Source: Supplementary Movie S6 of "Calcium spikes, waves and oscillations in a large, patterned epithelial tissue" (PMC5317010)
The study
The authors dissect wing imaginal discs from third-instar Drosophila larvae, culture them outside the animal, and film a genetically encoded calcium sensor to describe calcium activity across a large epithelium and what it depends on.

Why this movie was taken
It is part of a set comparing culture media, which were PBS or Schneider's medium, alone or with insulin or fly extract. Here a disc is kept in PBS only, in a long recording. GCaMP5G is expressed ubiquitously (GAL4/UAS, actin or tubulin promoter) and shown in grey, brighter when cytosolic calcium is higher. Single panel, LED-illuminated camera imaging, 20x air objective, 23 °C. The printed clock (mm:ss) runs from 00:00 to 124:40, about 20 s per distinct frame if evenly spaced; each image seems to be repeated in the file. There is no scale bar. A second piece of tissue at lower left is not identified in the frames or the text.

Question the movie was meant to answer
What does the calcium signal in a wing disc do over about two hours in PBS, and does it differ between places or times?

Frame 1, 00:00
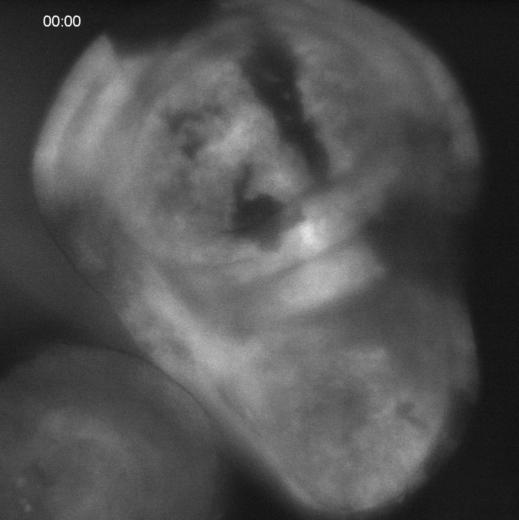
The wing imaginal disc is a larval epithelial sac whose columnar disc proper will form the adult wing and dorsal thorax, with a thin peripodial layer across its lumen. From its shape, the rounded upper lobe is probably the pouch, the folded bands the hinge and the lower lobe the notum. In disc cells, cytosolic calcium is normally kept low by SERCA and plasma-membrane pumps. Other work shows that IP3 receptors can release it from the ER and that innexin gap junctions can pass the signal between neighbours, giving single-cell spikes or intercellular waves. PBS supplies no nutrients, insulin or fly extract, so this recording asks what activity the tissue generates from its own resources as it ages outside the larva.

At the start, GCaMP5G reports a broad, uneven baseline across the disc, with no discrete flashing cell or wavefront distinguishable. The brightest patch lies in the folds between pouch and notum; it may be cells with raised calcium, perhaps after dissection, but stacked epithelium in a fold would also add fluorescence. The dark clefts are probably deep folds or gaps. The neighbouring tissue is dimmer, with faint concentric folds suggesting another disc, though its identity is unknown. One frame cannot separate resting differences from activity.

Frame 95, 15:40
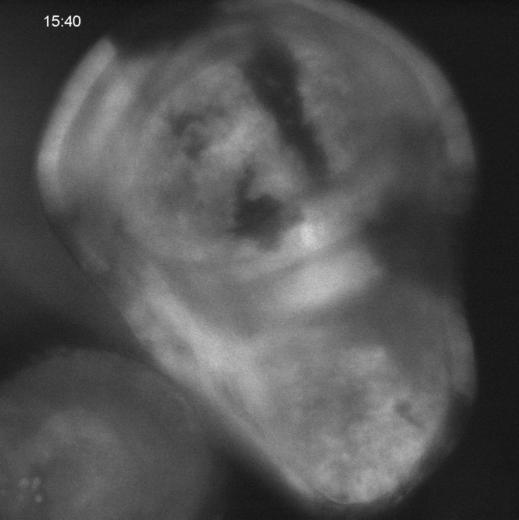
The disc holds its calcium close to a steady baseline for the first quarter hour in PBS, with no wave and no sharp flash. The only possible activity is a faint, blurred patch near the notum tip, a few per cent above its surroundings, at about 5:00 and again from 7:00 to 8:20. It could be a weak release in a small group of cells, a flat peripodial cell, or one cell out of focus. The bright hinge patch and neighbouring fold persist with little change, which argues against a brief post-dissection transient and favours stacked epithelium or a sustained local elevation.

The clearest slow difference is a rise of roughly a fifth in GCaMP5G signal at the far end of the notum, where the tissue also looks more mottled. Calcium may be creeping up there in groups of cells, perhaps because pumps and leak are drifting out of balance. However, the whole disc outline draws in slightly and the outer pouch fold sharpens, so tissue compaction or a small focus shift could explain much of it. The shrinkage itself might reflect water loss or epithelial contraction; neither is tested here. A few bright bodies beside the neighbour's fold change position while staying bright, so they are probably loose cells or particles, not spikes.

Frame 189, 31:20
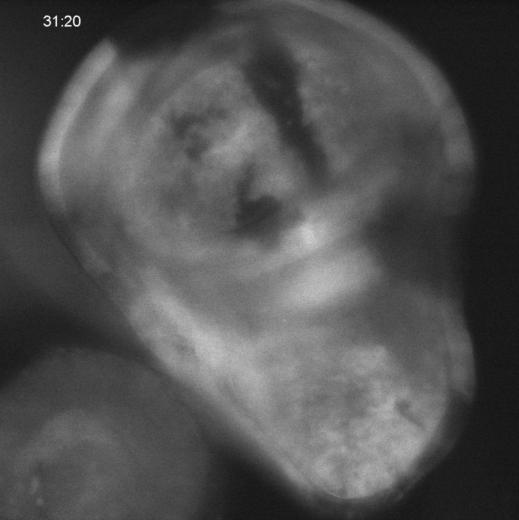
The disc still holds a mostly steady calcium baseline, but the notum now gives its first sharp calcium event. A small spot, roughly the size of one cell or a few, begins to brighten in the mottled end of the notum at about 22:00, is strongest at 23:20 and is gone at 24:00. It stays in one place for nearly two minutes, climbs gradually and switches off quickly, and its neighbours do not brighten visibly. This fits a local calcium spike, probably release from the ER through IP3 receptors that pumps then cleared without recruiting adjacent cells through gap junctions. Its fixed position makes a drifting particle unlikely.

The mottled notum pattern otherwise keeps its layout, so its patches are lasting differences in calcium, sensor level or tissue thickness rather than flickering cells. The hinge patch also persists. The dark pit beside it narrows slightly and the notum tip draws in a little, consistent with continued slow compaction. No wave is evident, so PBS alone appears to sustain little coordinated signalling so far.

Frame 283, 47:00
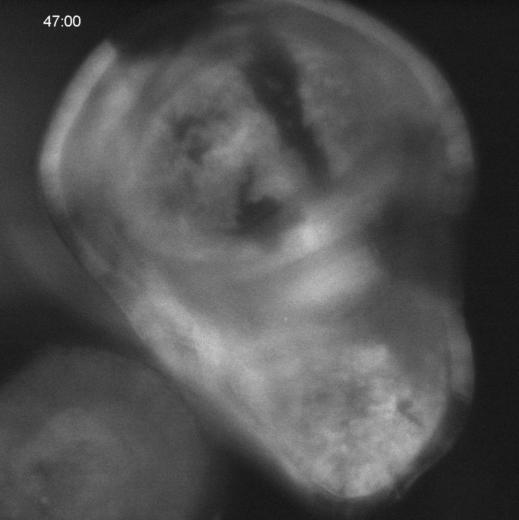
The notum becomes intermittently active while the pouch and hinge stay silent. A small spot near the notum's outer edge lights up at 40:00 to 40:20. A broader patch near the notum tip then brightens by about a tenth, from roughly 42:00 to 45:00 with its peak near 43:40, and another patch in the mottled region lasts only from 46:20 to 46:40. These look like separate local calcium releases cleared by pumps, since none travels across the disc. The patches are wider and softer than the earlier sharp spot, so they may be small coupled groups, flat peripodial cells, or single cells out of focus.

The slow rise of the notum levels off at about 35 minutes. The cells beside the small notch in the notum are part of that rise, since they have brightened smoothly from the start, so they need not be a separate stress response. The pouch dims by about a tenth over the interval, which could be lower calcium, sensor bleaching or movement out of focus. The outline barely moves, so the earlier compaction has nearly stopped.

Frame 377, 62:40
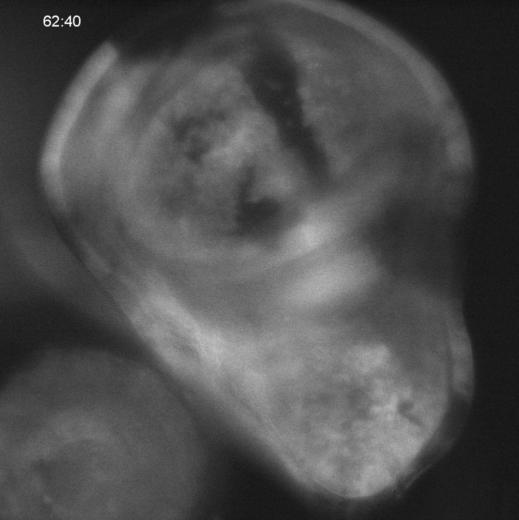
The notum now fires local calcium events about once every minute or two, with about ten in this interval, while no wave crosses the disc and the pouch and hinge give none. In the middle of the mottled notum a spot builds from 47:20, peaks at 48:00 to 48:20 inside a fainter halo and is gone by 49:00. Another patch follows at 49:20 to 50:00. From 50:40 a patch and a sharp spot flash nearly together, the spot at the same edge site that lit at 40:20, so one cell or group can fire repeatedly. A single-frame spot at 59:20 shows that some events last 20 seconds or so, and a faint patch appears on the notum's flank at 62:20 to 62:40.

The nearest thing to recruitment is a faint patch in the upper notum that appears at 54:20, widens severalfold by 55:00 and is gone by 55:40. This could be a local transient passing through gap junctions and then dying out, although a signal from a deeper or overlying layer would also look broad. Notum, hinge and pouch baselines meanwhile all sink by roughly 5 to 8%, which suggests bleaching or slow settling through focus more than a regional fall in calcium. The outline barely changes.

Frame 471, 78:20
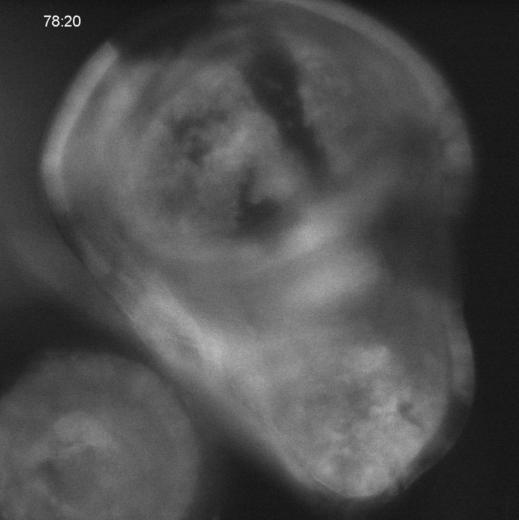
The notum keeps producing confined calcium events, though less often than in the previous quarter hour. A broad, faint patch glows near its lower flank from about 65:40 to 67:00. A tighter patch next to it follows from 67:20 to 68:40, which may be recruitment of adjoining cells or two independent releases. At about 75:40 to 77:20 two sites fire together: a patch where the 23:20 spot appeared, and the edge site that lit at 40:20 and 51:00. Repeated firing at the same places suggests that a few cells are more excitable than the rest, rather than calcium control failing everywhere. The pouch and hinge show no flash and dim by a few per cent.

The main slow change is in the neighbouring tissue. Its centre brightens by roughly a tenth, faint patches appear near its rim, and its edge draws in and becomes clearer. One patch beside its central fold rises slightly at about 72:00 to 75:20 and falls back by 77:20, perhaps a slow local release. The overall rise could be leak outpacing pumping in stressed cells, but the sharper folds and edge fit compaction or movement into focus at least as well. Because the wing disc does not brighten with it, a general rise in lamp output is unlikely.

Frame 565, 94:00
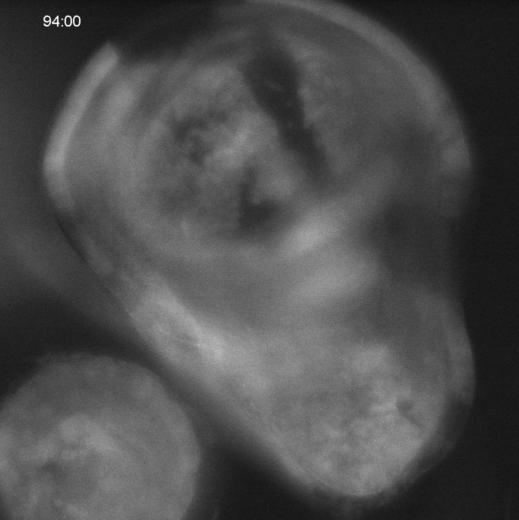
The notum fires a run of brief, sharp calcium spikes, each about the size of one cell or a few. They occur at 78:40 to 79:20 near the outer edge, at 80:20 to 81:20 near the upper edge of the mottled notum, in single frames at 83:40 and 87:40, and at 90:40 to 91:20 near the outer edge. They last from about 20 seconds to a minute, and no neighbour visibly follows. Short ER releases that stay within one cell or a small group would fit, with too little signal passing through gap junctions to start a wave. Their scatter shows several cells are capable of firing after 80 minutes in PBS, and their fixed positions make drifting particles unlikely.

The neighbouring tissue keeps brightening slowly, now in its rim as well as its central folds, while the notum's mottling softens and dims slightly. This divergence again argues against a lamp change. Calcium may be rising gradually in the neighbour, but its small shift toward the disc keeps movement or focus in play. The pouch and hinge give no flash, and the pouch signal stops falling at about 84 minutes.

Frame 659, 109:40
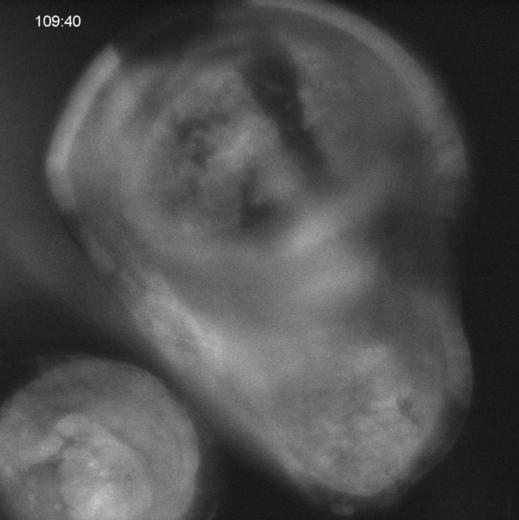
Both tissues now produce discrete calcium events. In the neighbour, two spots flash at about 94:00 to 95:00, the sharper one for only 40 seconds. A small patch beside its central fold flashes from 99:00 to 99:40, and weaker spots follow at 101:00 and 103:40. A spot on its central mound jumps up at 107:00, declines over two minutes and brightens again at 109:20 to 109:40. That repeated firing is consistent with release and clearance in one cell or a few, rather than calcium held permanently high. The mound's broad glow has been climbing faster and faster, but its folds and the tissue edge also sharpen, so tissue rising into focus probably contributes.

The notum remains active too. Soft patches appear at 95:20 to 95:40, at 97:00 to 97:40 (including one on its flank at 97:20) and at 106:40 to 107:20, a sharp cell-sized spot flashes near its tip at 99:00 to 99:40, and a weaker spot appears at 104:00. Coincidence of the 99:20 flash with the neighbour's is too little to imply coupling. The pouch and hinge give no flash. The pouch margin draws in more clearly again, so compaction has resumed. No wave is evident.

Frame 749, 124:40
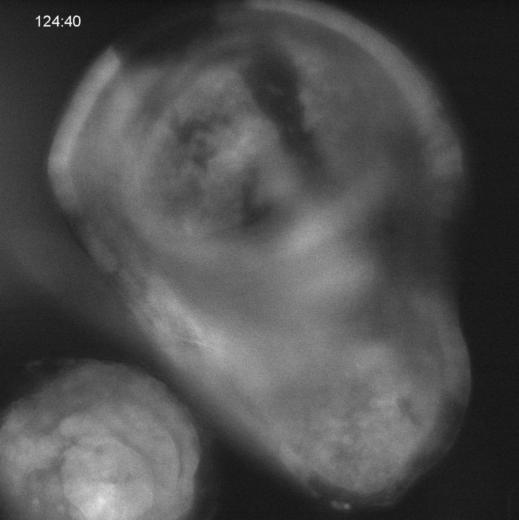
The neighbouring tissue now produces frequent calcium spikes, and the same sites fire more than once. The mound spot flares again from 111:00, peaks at 111:20 and fades over about two minutes. A spot between mound and rim peaks at 114:00, fades by 115:40 and fires again at 118:40 to 119:40. A second spot beside the central fold is bright at about 114:00 to 115:20 and again at 117:00 to 117:40. From 118:20 to about 123:20 several closely spaced sites near the rim light in turn, one of them at both 119:00 and 121:00. Repeated ER release and refilling in a few excitable cells would fit. The close succession leaves room for local recruitment through gap junctions, but no front spreads across the tissue. The broad glow levels off at about 117 minutes, so it does not drive each spike, and sharpening folds mean focus still contributes to it.

The wing disc is quieter. One soft patch glows from 109:40 to 111:20 in the part of the notum that fired at 23:20 and 76:20, and no clear notum event follows. The pouch and hinge give no flash. The pouch signal creeps up as its margin draws in further. Whether late stress or nutrient lack drives the neighbour's spikes is untested.

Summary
The wing disc cells keep resting cytosolic calcium low by balancing leak with pumping. Other work shows that ER release through IP3 receptors can raise it and that gap junctions made with Inx2 spread the rise (PMC4980486). In PBS the disc shows an uneven baseline that drifts slowly. The notum brightens until about 35 minutes and then fades, while the pouch dims by about a fifth until 84 minutes and then partly recovers, so bleaching alone cannot explain it. Focus and compaction probably contribute. The margin draws in during the first half hour and again after about 80 minutes.

On that baseline the notum produces roughly 30 local calcium events, each lasting from about 20 seconds to three minutes. They are rare before 40 minutes, most frequent from 47 to 63 minutes, and almost absent after 111 minutes. Some are sharp and cell-sized, others soft patches, and a few sites fire repeatedly. The pouch and hinge stay quiet. The neighbouring tissue is dim for the first hour, then brightens with increasing speed until about 117 minutes. Its discrete spikes become frequent from about 94 minutes, with repeated firing at the same sites after 107 minutes. No travelling wave is evident in either tissue.

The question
The movie largely answers it for this disc. Calcium activity in PBS is local and uncoordinated. It differs by place: the notum and its flank fire (for example at 23:20, 43:40, 48:20, 51:00, 76:20, 81:00, 90:40 and 99:20), while the pouch and hinge give no clear event in any of the frames, which are 20 seconds apart. It differs by time: notum activity comes mainly between 40 and 111 minutes, and the neighbour's mainly after 94. At 55:00 a faint notum patch widened before vanishing, so brief local recruitment is possible. Events shorter than 20 seconds could be missed, and focus, thickness and bleaching confound the slow changes. One disc cannot show that PBS causes the quiet, but companion Movie S7a, in Schneider's medium, shows a pouch spike within 11 minutes, and Movie S7b, with fly extract, shows large pouch waves. Other work likewise finds that low fly extract gives spikes and more gives waves (PMC8601605).

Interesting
1. The neighbour becomes active late, as the notum falls quiet. Its concentric folds and central mound suggest a leg disc, with moderate confidence. Disc types might differ in stress tolerance or calcium excitability, or late focus may simply reveal its cells. Filming identified leg and wing discs side by side as z-stacks, with a calcium-insensitive reference fluorophore, would separate these. Blocking IP3 receptors or SERCA would test the source of its spikes.

2. All clear wing disc events lie in the notum or on its flank. They could come from columnar epithelium, squamous peripodial cells, or muscle precursors, which lie beneath the notum epithelium (PMC8021398); tracheal cells are also possible. That the restriction is regional is fairly clear, but the cell type is not: soft patches may be wide cells, small groups or defocused single cells. Tissue-specific GCaMP drivers and faster confocal imaging would identify them.

3. A few sites fire repeatedly: one notum edge site at 40:20, 51:00 and 76:40, and several neighbour sites minutes apart. A model in other work proposes sparse initiator cells with high phospholipase C activity among standby cells (PMC8601605). Lasting differences of that kind would fit, with low to moderate confidence. Mapping firing sites over hours, with and without Inx2 or phospholipase C knockdown, would test it.

